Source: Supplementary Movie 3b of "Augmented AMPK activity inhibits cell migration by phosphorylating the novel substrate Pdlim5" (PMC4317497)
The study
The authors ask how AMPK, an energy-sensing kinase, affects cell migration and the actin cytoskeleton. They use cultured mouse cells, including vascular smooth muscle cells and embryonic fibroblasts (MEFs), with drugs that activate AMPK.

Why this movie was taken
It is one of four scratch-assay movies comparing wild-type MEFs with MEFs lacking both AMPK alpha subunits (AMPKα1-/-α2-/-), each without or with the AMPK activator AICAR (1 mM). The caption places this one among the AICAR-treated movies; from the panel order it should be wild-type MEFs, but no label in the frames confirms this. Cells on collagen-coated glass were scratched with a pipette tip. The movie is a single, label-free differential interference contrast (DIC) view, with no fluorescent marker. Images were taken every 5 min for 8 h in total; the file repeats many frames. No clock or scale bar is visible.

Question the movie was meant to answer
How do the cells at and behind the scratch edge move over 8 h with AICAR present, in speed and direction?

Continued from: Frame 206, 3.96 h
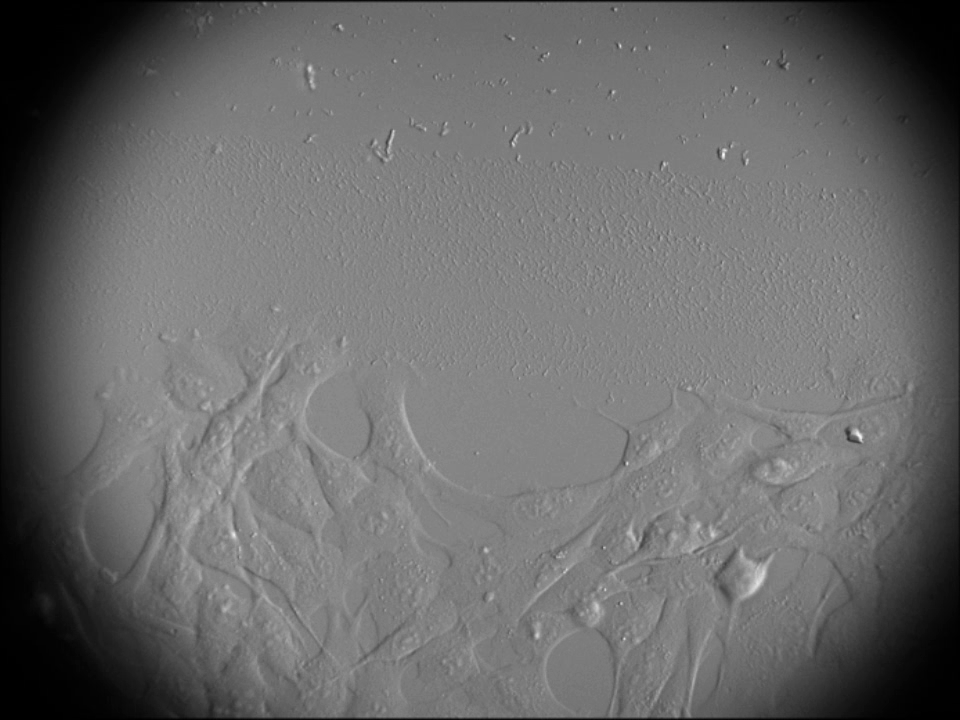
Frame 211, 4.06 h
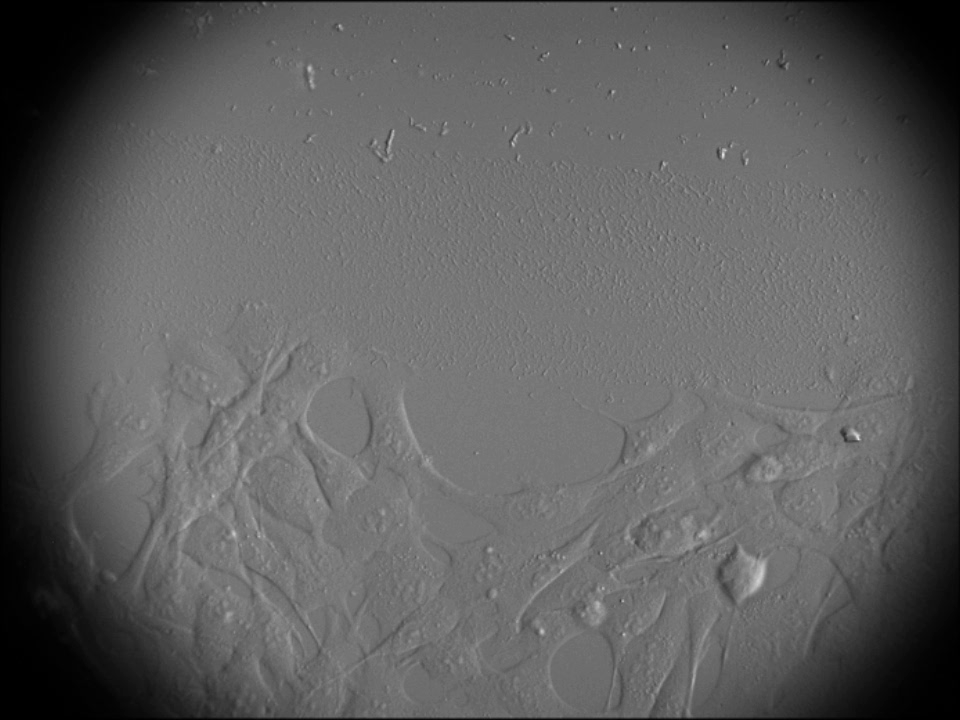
The leader on the left is converting ruffling into spreading: beside the bundled followers' tip, a thin, fan-shaped lamella has reached a little farther onto the glass, and the raised folds along the neighbouring left margin have largely flattened. Actin growth there is probably now gripping the collagen rather than lifting back. The follower bundle has loosened slightly, with a small opening exposed on its left flank, and the cell bordering the leftmost gap shows a spiky margin again. These spikes could be retraction fibres or new filopodia.

The bay between the column and the blunt-fronted cell now appears enclosed, because their thin margins seem to meet across its mouth, adding to the earlier bridge at its base. The faint edge makes this contact tentative. On the right, the ruffled point has broadened into a smooth, concave margin.

The star-shaped cell is rounder, with shorter spikes and a less distinct tail, which makes mitotic entry more plausible, but it has not divided. The oval cell nearer the edge has become a smaller, rounder bulge.

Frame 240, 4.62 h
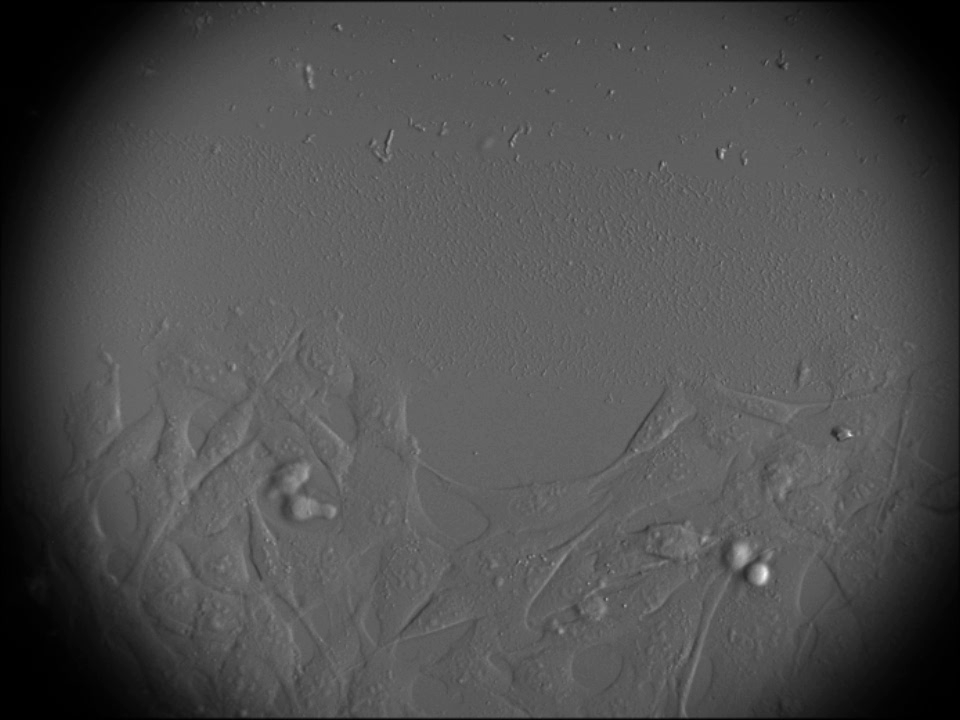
The star-shaped cell behind the right front was in mitosis: it rounded by about 4.25 h, stayed compact, then cleaved at about 4.52 h into two bright spheres. Its contraction was therefore at least partly mitotic rounding, with the spikes probably retraction fibres.

A broad, flat cell behind the left front drew into a star over about 15 minutes, then abruptly became two or three blebbing lobes by 4.62 h. This is probably cytokinesis, since an earlier cell also blebbed as it divided, but without a clear spherical stage apoptosis remains possible; respreading daughters would decide.

Spreading neighbours have shrunk the enclosed bay beside the column, supporting the tentative contact across its mouth, and the leftmost gap has narrowed too. The follower bundle has loosened into separate spindles with openings between them, so its tightness was temporary. The outer front gained little: the leftmost cell raised a pointed process, while the cell bordering the wide bay pulled into a taut triangle.

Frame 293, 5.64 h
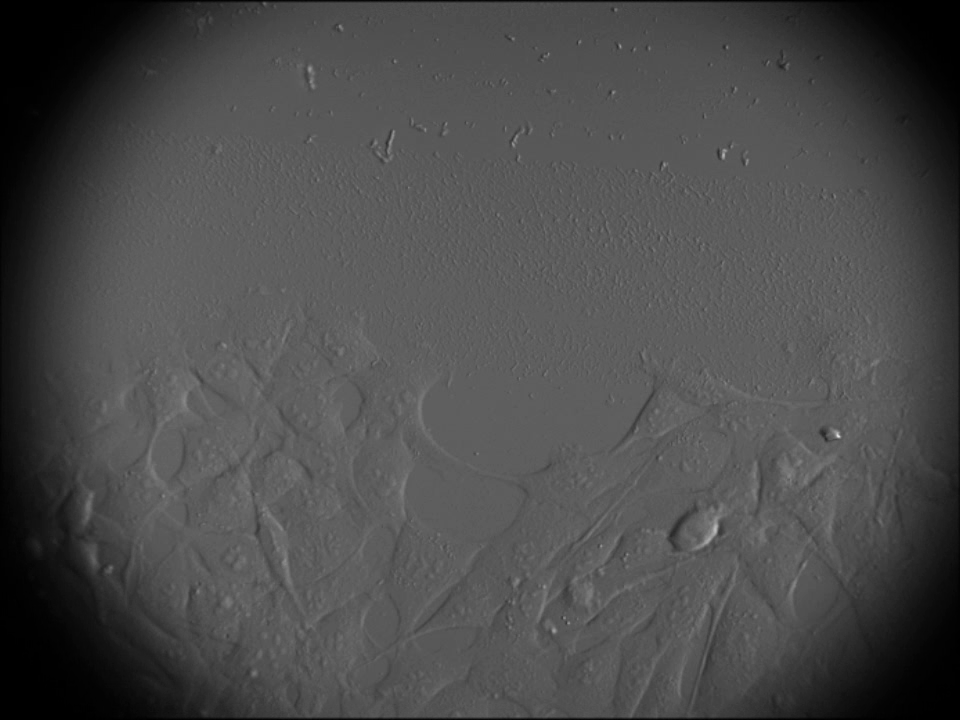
The lobed cell behind the left front was dividing, which removes my apoptosis alternative: its two blebbing halves stayed raised until about 4.79 h, then flattened as living daughters by about 5.0 h. The star-shaped cell's daughters respread at different speeds: one was flat by about 5.1 h, while its sister stayed a raised knob until about 5.5 h. A third cell, bordering the leftmost gap, contracted, rounded by about 5.3 h and pinched in two by 5.47 h. Neighbours meanwhile spread over that gap. Behind the right front, the thick, granular cell that had been a spindle at 3.4 to 3.6 h has drawn into a compact, sharply outlined oval since about 5.5 h; it lowered once before without dividing, so mitosis is only a possibility.

The outer front has barely advanced, and the leftmost pointed process has subsided into a flatter margin. Instead, the cells flanking the wide central bay have edged toward each other, while its rim became a smooth arc, probably under actomyosin tension. The central gap behind that rim has enlarged, and new openings appeared on the left, so the sheet is redistributing cells rather than closing uniformly.

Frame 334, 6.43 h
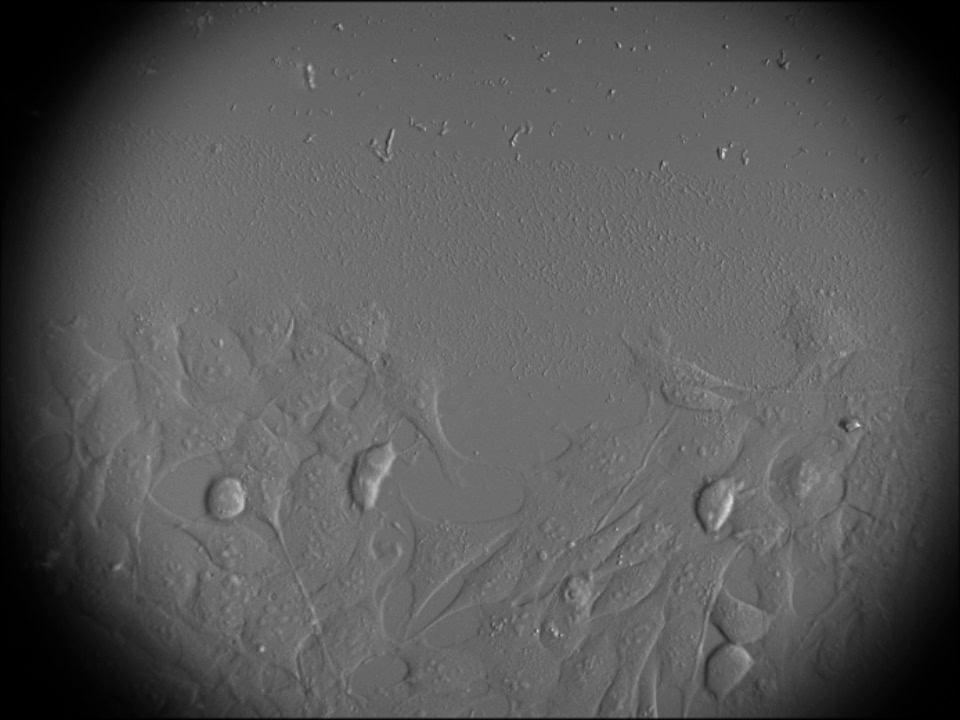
The edge cells are gaining ground on both flanks while the sheet tears at its centre. On the right, a ruffled point raised by about 5.9 h has broadened into a fan-shaped lamella well out on the glass, linked to its neighbour by a taut concave margin; the leftmost margin has also advanced, but the column's tip has barely moved. The thin arc along the central bay gave way after about 5.9 h, joining the bay to the gap behind. Its left remnant is now a tapering tail and its right side has drawn back and ruffled, which supports the tension I suggested.

Behind the left front, a flat cell contracted, became angular by 6.16 h and then spherical, probably entering mitosis and exposing glass beside it. Another cell next to the central gap has shrunk into a raised, irregular body. Deep on the right, a thickened cell has been replaced by two compact bodies since 6.30 h, probably by cytokinesis. The oval cell remains raised and undivided, whereas the leftmost daughters have flattened.

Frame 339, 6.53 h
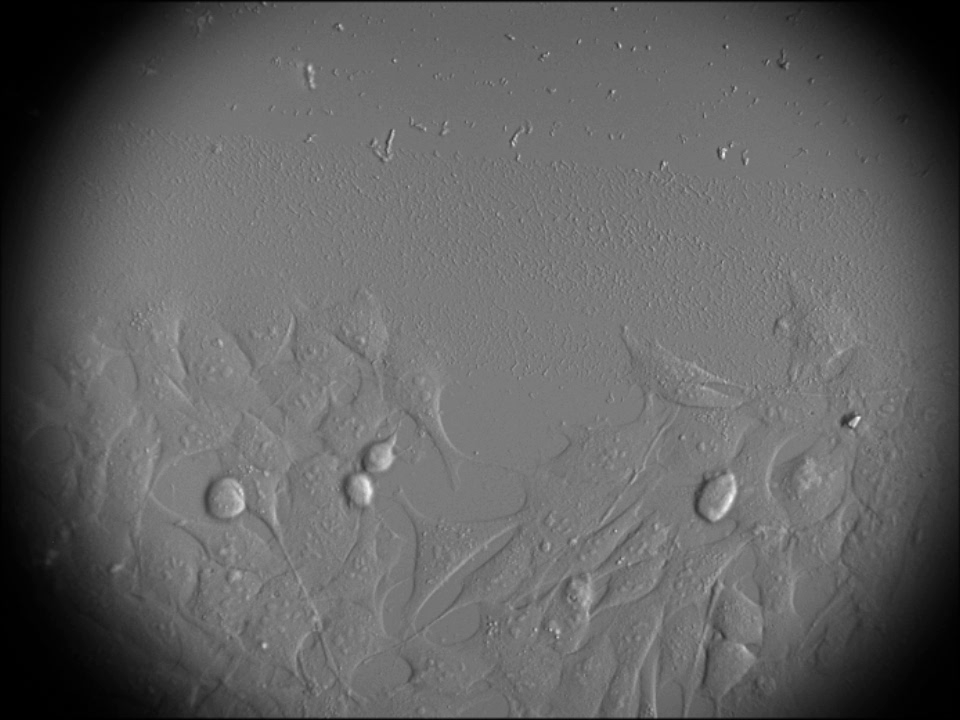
The irregular, raised cell beside the central gap has divided, cleaving within about six minutes into two bright, rounded bodies, so its earlier shrinkage was at least partly mitotic contraction. One daughter keeps a short, pointed process toward the front, probably a surviving adhesion or retraction fibre, which suggests that rounding need not be complete before an actomyosin ring cuts the cell. The sphere behind the left front remains undivided. The oval cell on the right has lost most of its spikes and become smoother, strengthening the case for mitosis, though it has fluctuated before. Deep on the right, the two compact bodies are lower and more angular, as expected of daughters starting to respread.

At the front, cells are reshaping more than advancing. The right-hand lamella has narrowed into a pointed process with a raised fold, its neighbour's ruffled margin has drawn into a sharper triangle, and the column's lead cell has become more tapered. Myosin II is probably pulling in the margins between persistent adhesions. The central tear remains open.

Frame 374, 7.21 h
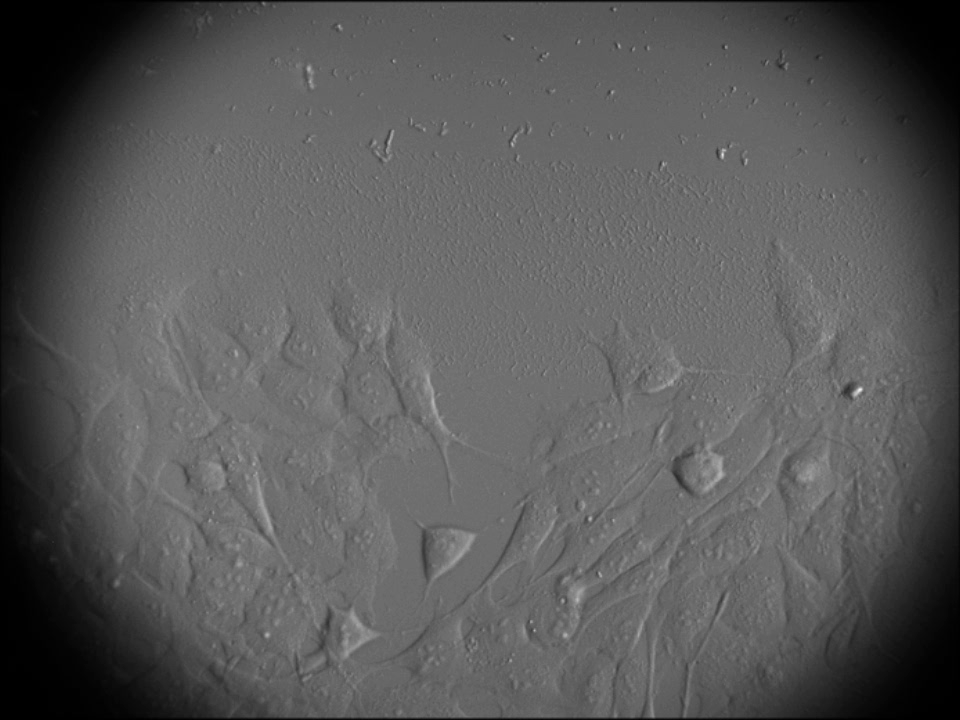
The cells are finishing one round of division while the sheet's centre opens further. The sphere behind the left front began to furrow at about 6.65 h and was two cells by 6.76 h, confirming mitosis. Its lower daughter flattened within about 15 minutes, but the other stayed raised past 7.09 h, so sisters re-adhere at different speeds. Together with neighbours, they have covered most of the glass exposed by rounding. Both daughters beside the central gap have also respread.

Within that gap, a broad, flat cell pulled its concave sides inward from about 6.76 h, becoming a star and then a compact triangle, nearly cut off from its neighbours. Myosin II is probably outpacing adhesion release; early mitotic rounding is possible, as it is for another thickened star behind the gap. The oval cell on the right has become angular without dividing, again weakening mitosis.

On the right, the lead cell has advanced its pointed front and become a tailed spindle, while its neighbour retracted into a compact, spiky form. The column's tip has barely moved.

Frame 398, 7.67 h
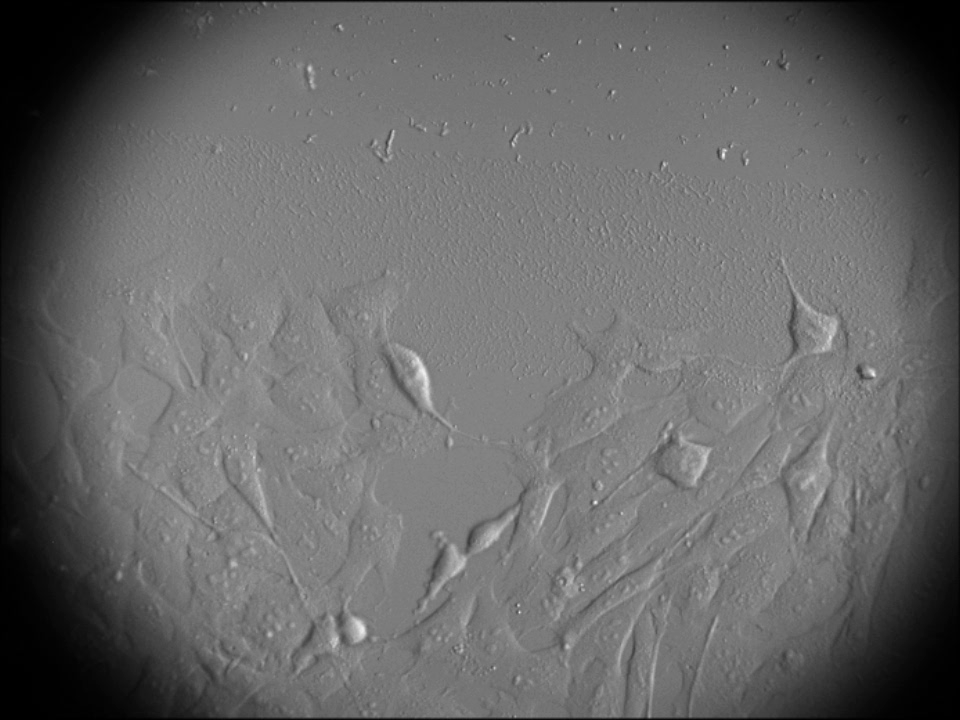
Two more contracted cells have divided, which supports the mitotic reading over simple retraction. The thickened star behind the gap split into two raised bodies by 7.44 h; one has since rounded into a sphere while its sister stays irregular. The compact triangle in the gap held its angular shape until about 7.52 h, then became a blebbing, lobed chain by 7.59 h and two spindle-shaped daughters by 7.67 h. They line up toward the cells on the gap's right side, probably pulled along surviving adhesions or contacts. The slower sister behind the left front has also flattened.

The right-hand lead cell has lost ground: from about 7.44 h its broad front shrank to a spike on a compact body, probably myosin II contraction around a persistent adhesion, though early mitosis is possible. Its spiky neighbour has respread instead. Beside the column, a follower has thickened into a spindle and withdrawn a long tail, while the left margin and column tip crept forward. The oval cell lengthened, then broadened without dividing.

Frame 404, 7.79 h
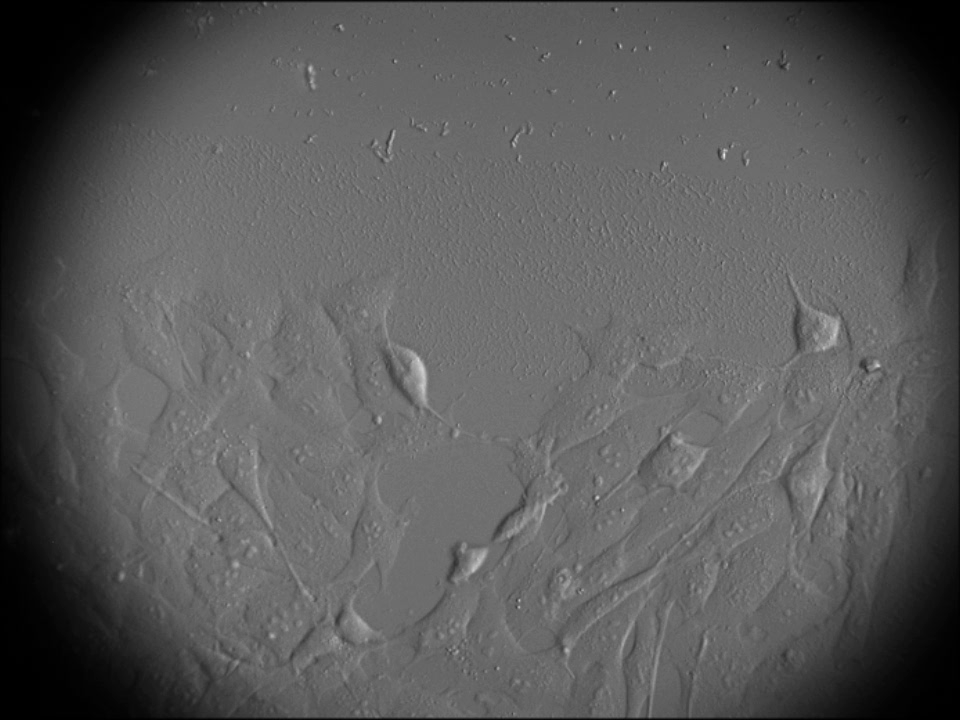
The newest daughters are re-adhering at different speeds. Behind the central gap, the sphere has become a low cone spreading a pointed base, while its irregular sister has flattened against the sheet. The two daughters inside the gap have instead contracted toward its right side: the lower one lost its long rear tail and shortened into a compact knob, and the other bunched against its neighbour. Contraction is probably pulling them along surviving contacts as rear adhesions release, leaving more bare glass behind them.

The right-hand lead cell has shortened its spike and become rounder, so early mitosis is somewhat more plausible, though it is still anchored and undivided. The follower beside the column has also compacted, with a shorter, thicker tail end. The oval cell has lowered and broadened, again arguing against imminent division. The left front and column tip hold their ground, and the small opening behind the left front persists, so cells are rearranging more than migrating outward.

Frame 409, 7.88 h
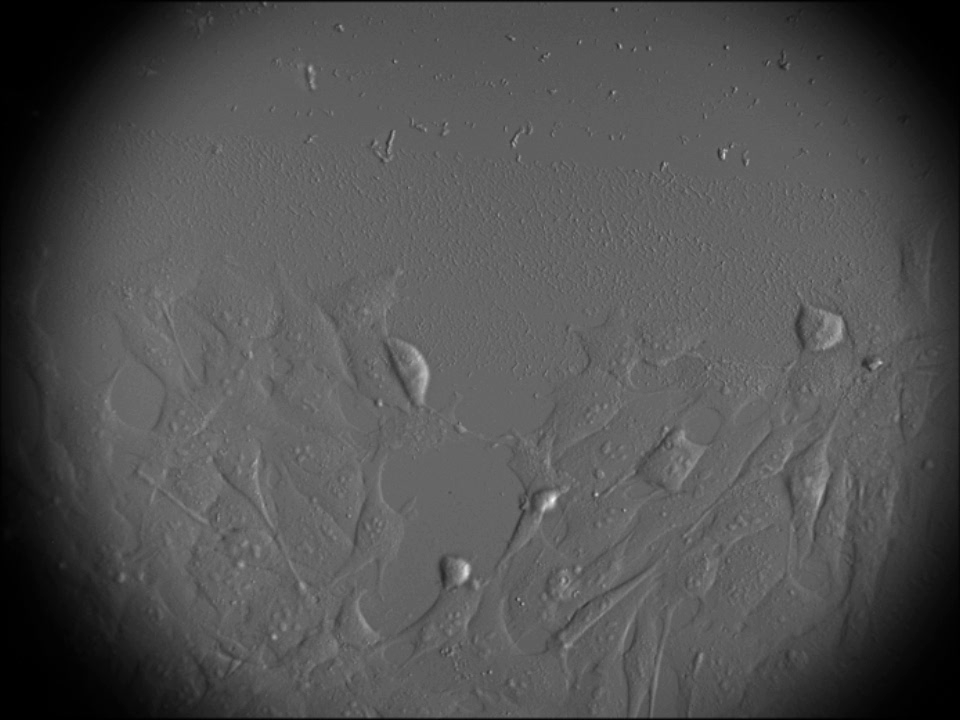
The two daughters inside the central gap have come apart instead of moving together toward its right side, so the shared pull I suggested at 7.79 h now looks wrong for the lower one. It has rounded into a small, bright sphere on the gap's rim, while its sister has gathered into a bright knob with a thin tail trailing back along that rim. The link between them has probably released. Slow re-adhesion would explain the sphere, although death is possible in a cell this small and round. By contrast, the daughter behind the gap that formed a low cone has flattened further.

The right-hand lead cell has withdrawn nearly all of its spike, and the follower beside the column has lost its tail to become a smooth oval. Both changes fit early mitotic rounding, but neither cell is spherical or dividing. The oval cell farther right has become squarer, again without dividing.

The left front and column tip hold, and the central gap stays open, so contraction here is adding no outward advance.

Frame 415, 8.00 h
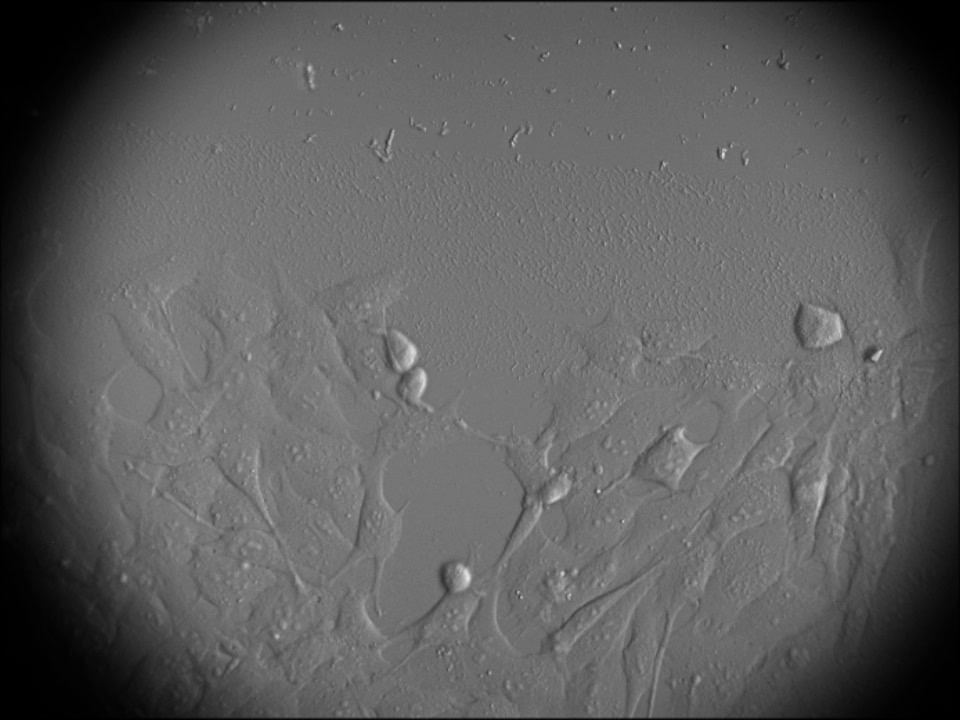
The follower beside the column has divided: the smooth oval cleaved across its long axis within about seven minutes, leaving two raised bodies end to end along the column's flank. Its tail loss and compaction were therefore at least partly mitotic rounding, and it too divided without an obvious spherical stage. The right-hand lead cell has lost its spike and become a compact, still angular body; mitotic entry is more plausible but unproven.

In the central gap, the small daughter remains a smooth, round cell without blebbing or breaking up, so slow re-adhesion still fits better than death, though neither is shown. Its sister's knob has broadened slightly, perhaps starting to respread, with its tail still attached. Farther left, the cells hold their positions; their clearer internal detail probably reflects a focus shift.

As the film ends, the scratch remains wide open, but the advance has lasted: both flanks lie roughly one to two cell lengths beyond their starting line. Individual protrusions often reversed while the cells as a group kept the ground they gained. Whether AICAR, through AMPK, limited that gain requires the matched movies.

